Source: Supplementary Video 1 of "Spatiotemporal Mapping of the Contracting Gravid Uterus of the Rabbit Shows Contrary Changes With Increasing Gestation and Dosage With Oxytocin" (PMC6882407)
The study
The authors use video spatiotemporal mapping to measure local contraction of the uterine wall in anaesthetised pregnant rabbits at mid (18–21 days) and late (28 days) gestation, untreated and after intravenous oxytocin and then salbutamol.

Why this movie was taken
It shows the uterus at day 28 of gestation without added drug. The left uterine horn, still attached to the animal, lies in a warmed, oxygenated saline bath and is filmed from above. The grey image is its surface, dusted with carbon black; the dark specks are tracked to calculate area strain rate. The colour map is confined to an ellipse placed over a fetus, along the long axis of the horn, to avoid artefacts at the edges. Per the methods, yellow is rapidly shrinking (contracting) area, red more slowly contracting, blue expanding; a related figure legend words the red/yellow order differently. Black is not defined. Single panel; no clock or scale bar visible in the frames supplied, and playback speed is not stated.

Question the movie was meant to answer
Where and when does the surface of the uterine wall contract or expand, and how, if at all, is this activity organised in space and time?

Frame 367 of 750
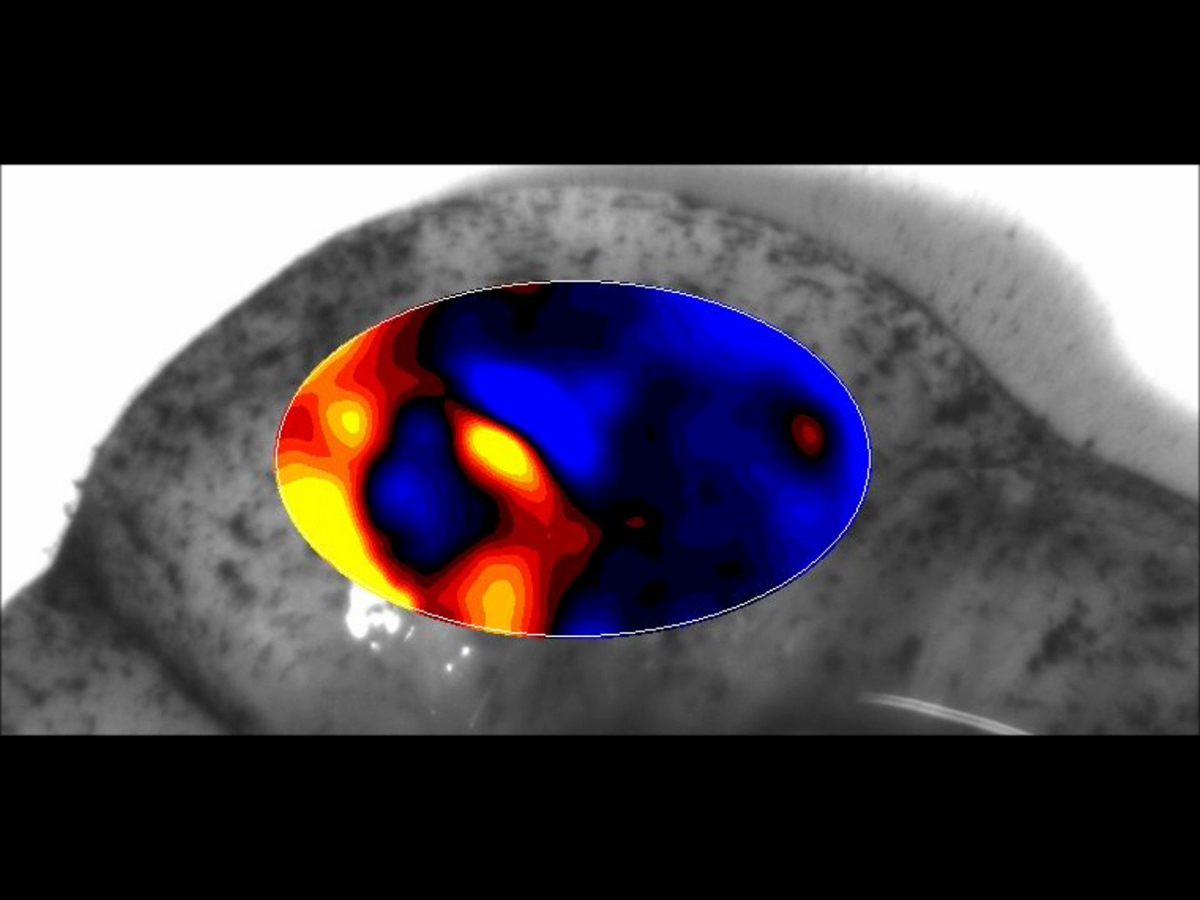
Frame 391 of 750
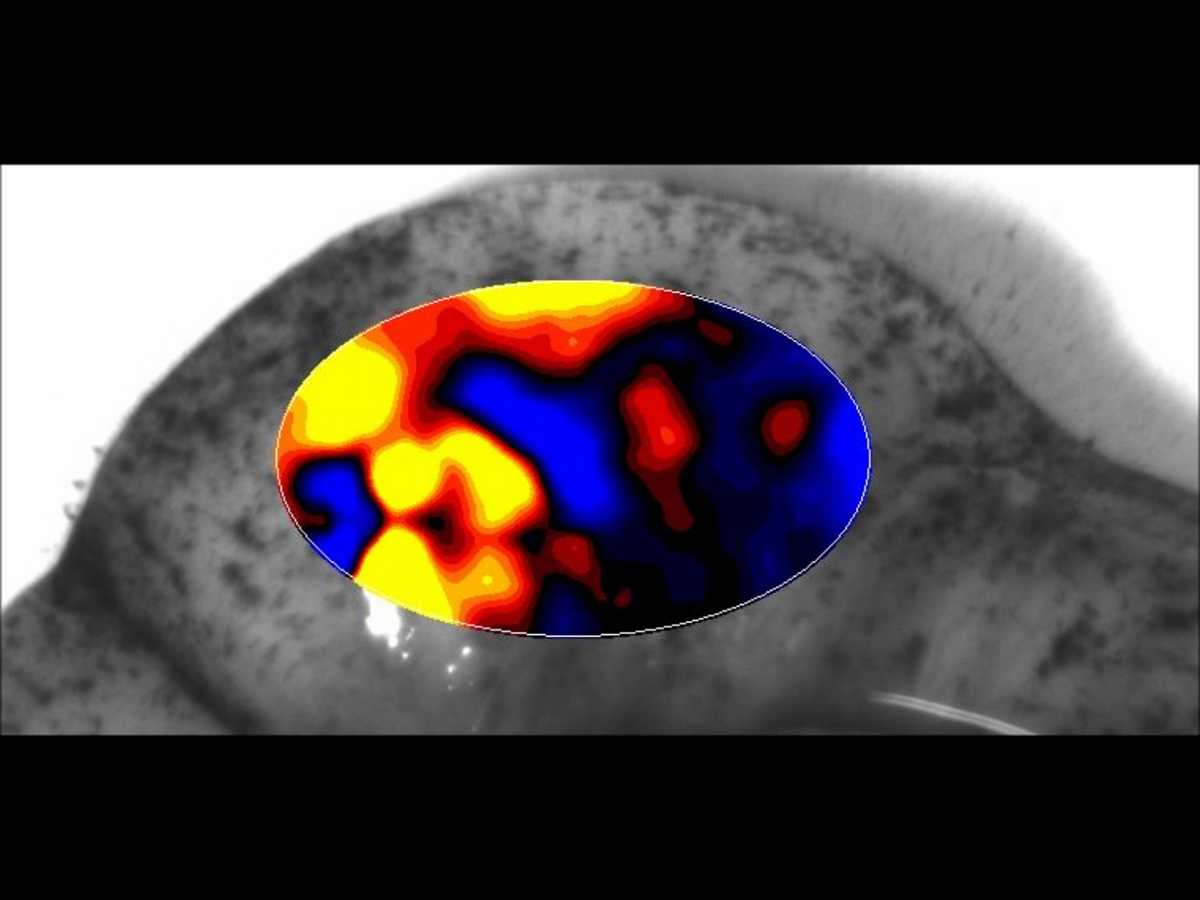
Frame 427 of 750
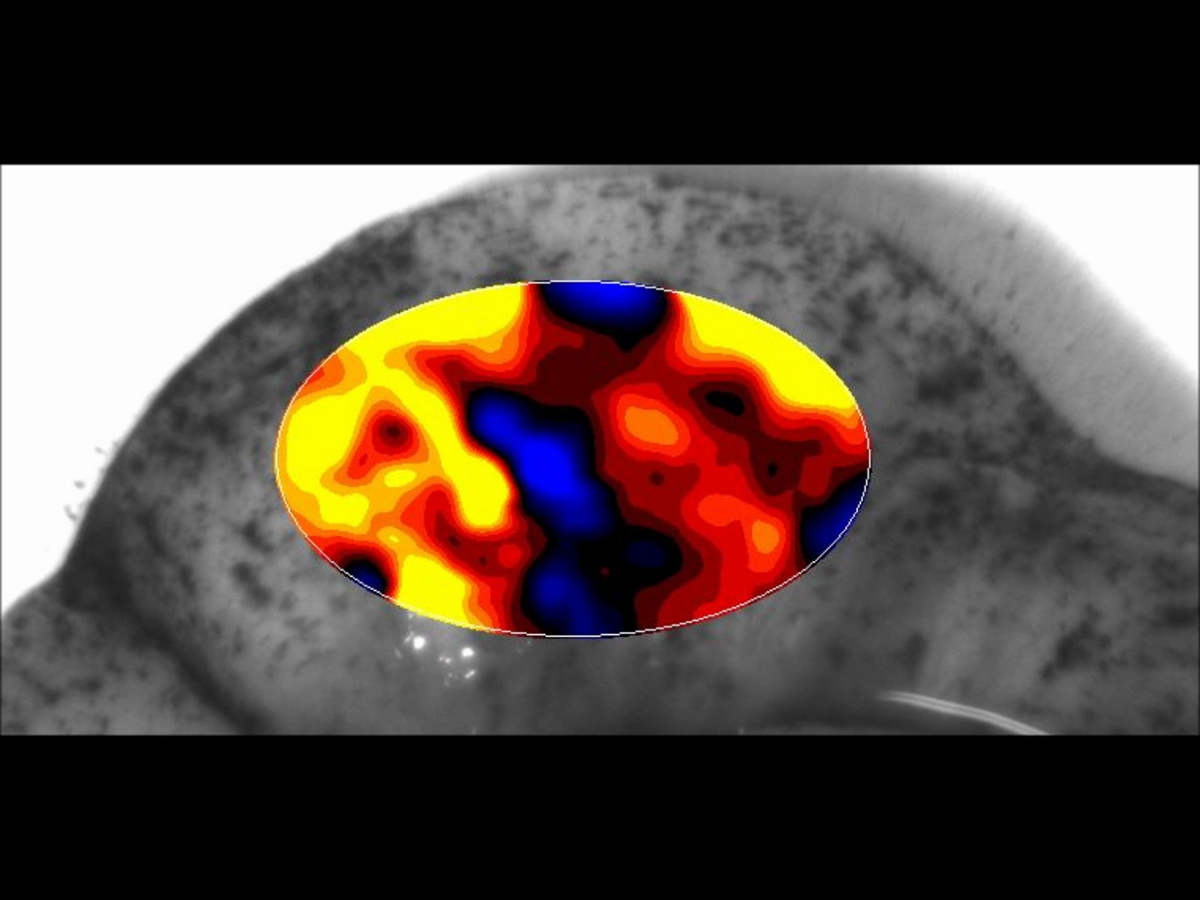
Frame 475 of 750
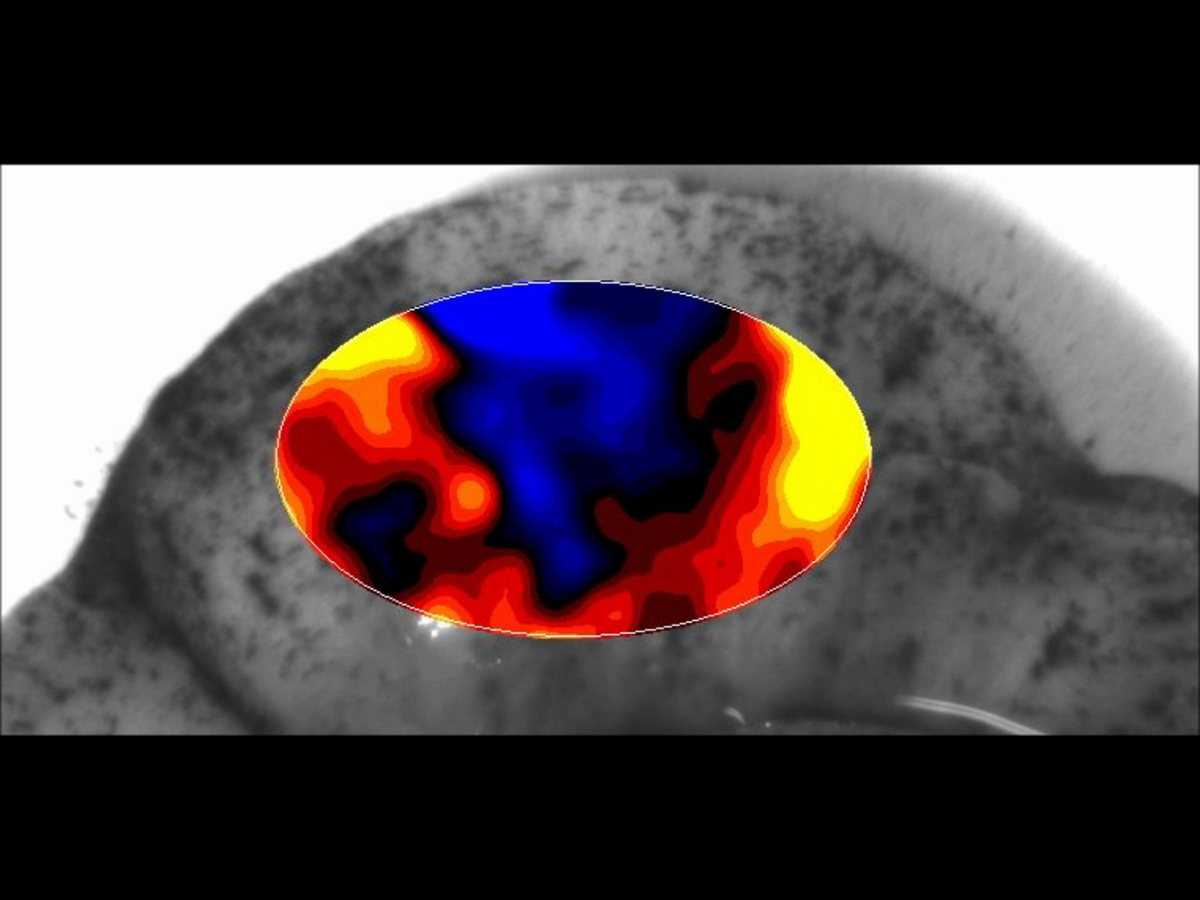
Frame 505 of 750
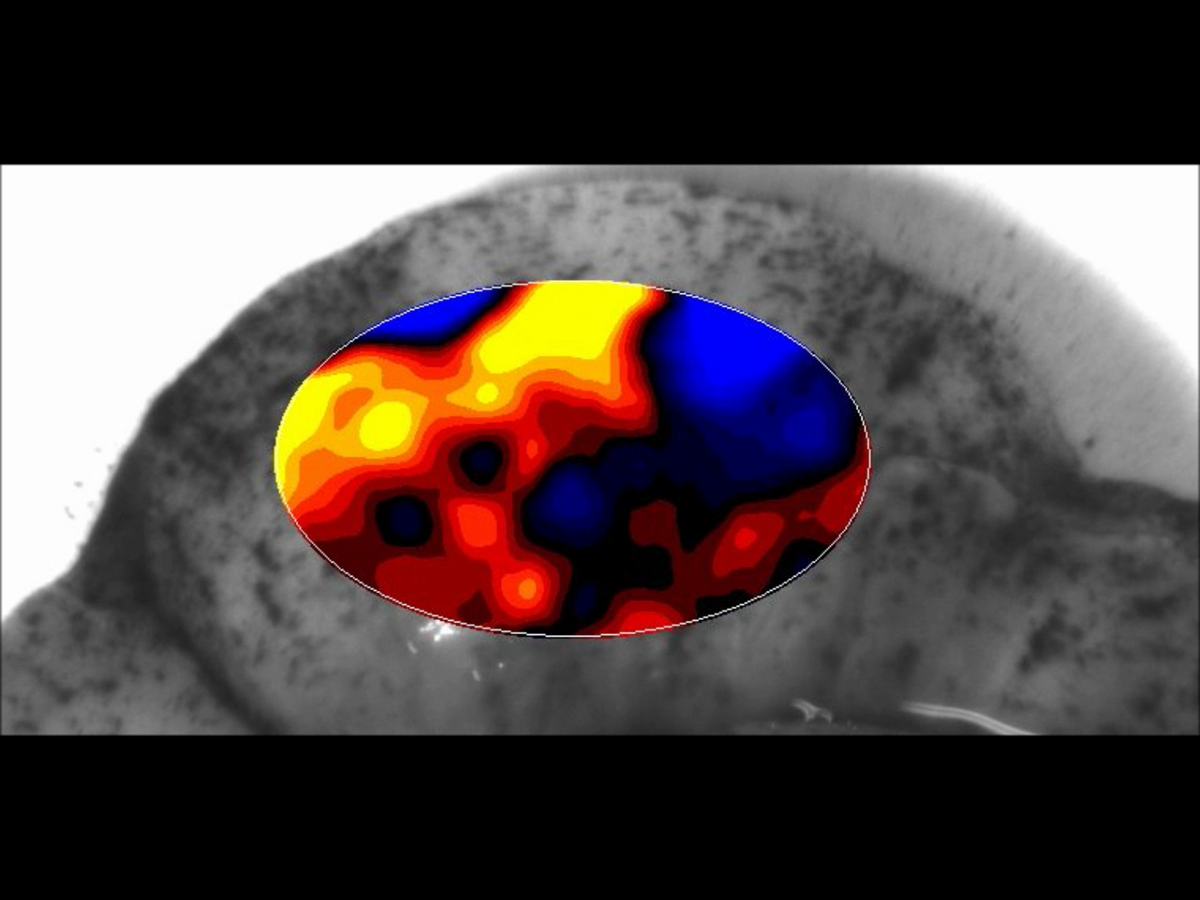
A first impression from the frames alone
Contraction splits at mid-edge and its two halves move apart. Frames: the edge shortens fast as one stretch at 391-404. Its centre then stops and expands (426-427), leaving a fast peak on each side. One peak moves along the edge and around the far tip (447-489). The other retreats toward the glare-side end (447-489) and is at that tip by 505-511. The expanding gap widens between them. Paired departure from a common origin is what conduction from a focus should look like, and is stronger evidence than either half alone. The notes credit movement mainly to the far-tip half and saw only the trailing side move on the other. Caveats: the glare-side end was already contracting at 362-391, and the far peak first appeared somewhat separately.

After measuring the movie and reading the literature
Relaxation, not contraction, spreads both ways once
In one spontaneous contraction of a late-pregnant rabbit uterus, two shortening zones move apart along the mapped edge, but only the ending of the contraction spread both ways from mid-edge; its beginning came from the glare-side tip.

The proposed focus needs shortening to begin at mid-edge and spread both ways. That test came out against it. At the lowest level joining the whole event cleanly, shortening begins at the glare-side tip on frame 349, reaches mid-edge by 379, the far flank by 409 and the far tip side by 451. At four stricter levels the far zone is a separate patch, so "one stretch splitting" is also too strong. Evidence on the other side is small: at strict levels mid-edge lights before its immediate left neighbour, and the far half does travel outward.

What is seen is two zones moving apart in this 1 event. A gap opens at mid-edge on frames 421-427, and the time at which shortening stops gets later on both sides, by 41 frames per 100 pixels leftward and 26 rightward. This V holds near the margin for most thresholds and fails deeper. The glare-side zone mostly shrinks from behind: its front stands still for frames 439-487, then shifts onto the tip as a second mid-edge patch joins it.

I tracked carbon specks outside the ellipse, ignoring the colours. They confirm the far contraction's travel. They show no left-going contraction, but re-expansion does run leftward in order from mid-edge (r -0.91, weak near the tip); to the right its order is irregular.

I then asked whether such endings recur. A scorer that passes a synthetic case finds a two-sided ending in 1 of 9, 0 of 8 and 1 of 9 patches here, depending on threshold, and in none of 2, 1 and 5 in the oxytocin movie. Patches more often end last in the middle. Gaps that open inside contraction do recur in the oxytocin movie, but reversed-time merging is also common. Figure 7B prints one such gap. So this is one instance, not a rule.

The best account is tip-first onset with a relay to the far patch, and mid-edge finishing early. Whether mid-edge relaxed or was pulled open is untested; the same laboratory warns that strain rate cannot say. No electrode lay inside the mapped field.

The paper reports patches joining and breaking up with no pacemaker, but not separate start and end fronts. Opposed contraction and relaxation directions are known in colon, and two-way electrical spread in rat uterus. What is left as new is a single measured example. Repeating the onset and offset maps across many contractions, with electrodes along the edge, would settle its worth.

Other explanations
1. Two-way conduction from a mid-edge focus (about 7%). The test it needs, a V in onset with apex at mid-edge, came out against it: onset is tip-first at 0.6. For: right half moves outward (onset 12-13 frames/100 px); mid-edge contracts again at about 253-319, 385-415, 493-529; and V-onset does occur in 3 of 9, 3 of 8 and 3 of 9 main-movie patches. One of these three includes this event at 0.6 and 1.0, but its earliest point is at the glare-side tip, -86 to -6 px. At stricter levels mid-edge (385) precedes 198-235 px (391-409), a short local leftward fill-in that also counts for it.

2. A single unbroken rightward wave (about 15%). For: onset order at 0.6. Against: separate patches at 0.8 and above; the tip outlasts it. Overlaps the best explanation.

3. Passive stretch of mid-edge by neighbours, or fetal movement (about 20%, as the cause of the gap; overlaps). Strain rate cannot separate relaxation from stretch, by the same group's own account. Test not possible without tension or electrical recording.

4. Tracking, curvature or display artefact (about 5%). Specks outside the map confirm far contraction and leftward re-expansion; left contraction has no such support, and map-to-ring correlation is only 0.5-0.6 on the upper half, 0.2-0.3 on the lower right.

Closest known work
PMC6882407 (source, opened): nearest. Same movie and method; patches aggregate and break up; Fig 7B prints a central-gap split. Differs: no onset or offset timing along the margin.

PMC5900429 (passages read): same group; in rabbit colon, contraction runs one way and relaxation returns the other, and positive strain may be passive. Nearest precedent for unlike onset and offset fronts.

PMC12949145 (passages read): electrode maps in non-pregnant rats include mid-horn events going both ways; known electrically, not mechanical and not pregnant.

PMC6046083 (passages read): late-pregnant rat bursts start near placental sites and spread; no mechanical offset.

PMC11180618 (passages read): mouse horn contractions have multiple origins and no directional bias.

Lammers and Hamid 1998 and Lammers 2015: seen only as citations, not opened.

Left as new: one measured example, in one late-pregnant rabbit movie, of a two-sided ending after a tip-first start.

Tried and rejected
- V in onset at mid-edge: not found over the outer margin settings, and onset is tip-first at 0.6.
- Offset V as a general rule: rejected; 1 of 9, 0 of 8, 1 of 9 main and 0 of 2, 0 of 1, 0 of 5 oxytocin patches. The scorer detects both Vs in a synthetic case.
- Split against reversed-time merge counts, two movies: rho 0.88-0.97, 5 splits and 2 merges; 0.70-0.82, 2 and 3; 0.50-0.62, 0 and 1. No consistent excess of splits.
- Earlier view that the left half had no off-map support: narrowed. Left contraction has none; left re-expansion has.
- Time per refresh: regression slope 0.20-0.25 (r 0.30-0.57) favours 0.2 s, but reduced-major-axis slopes of 0.40-0.67 leave it open; the Fig 7 step favours 0.2 s.
- Not possible: specks under the overlay; electrode comparison; active versus passive strain.

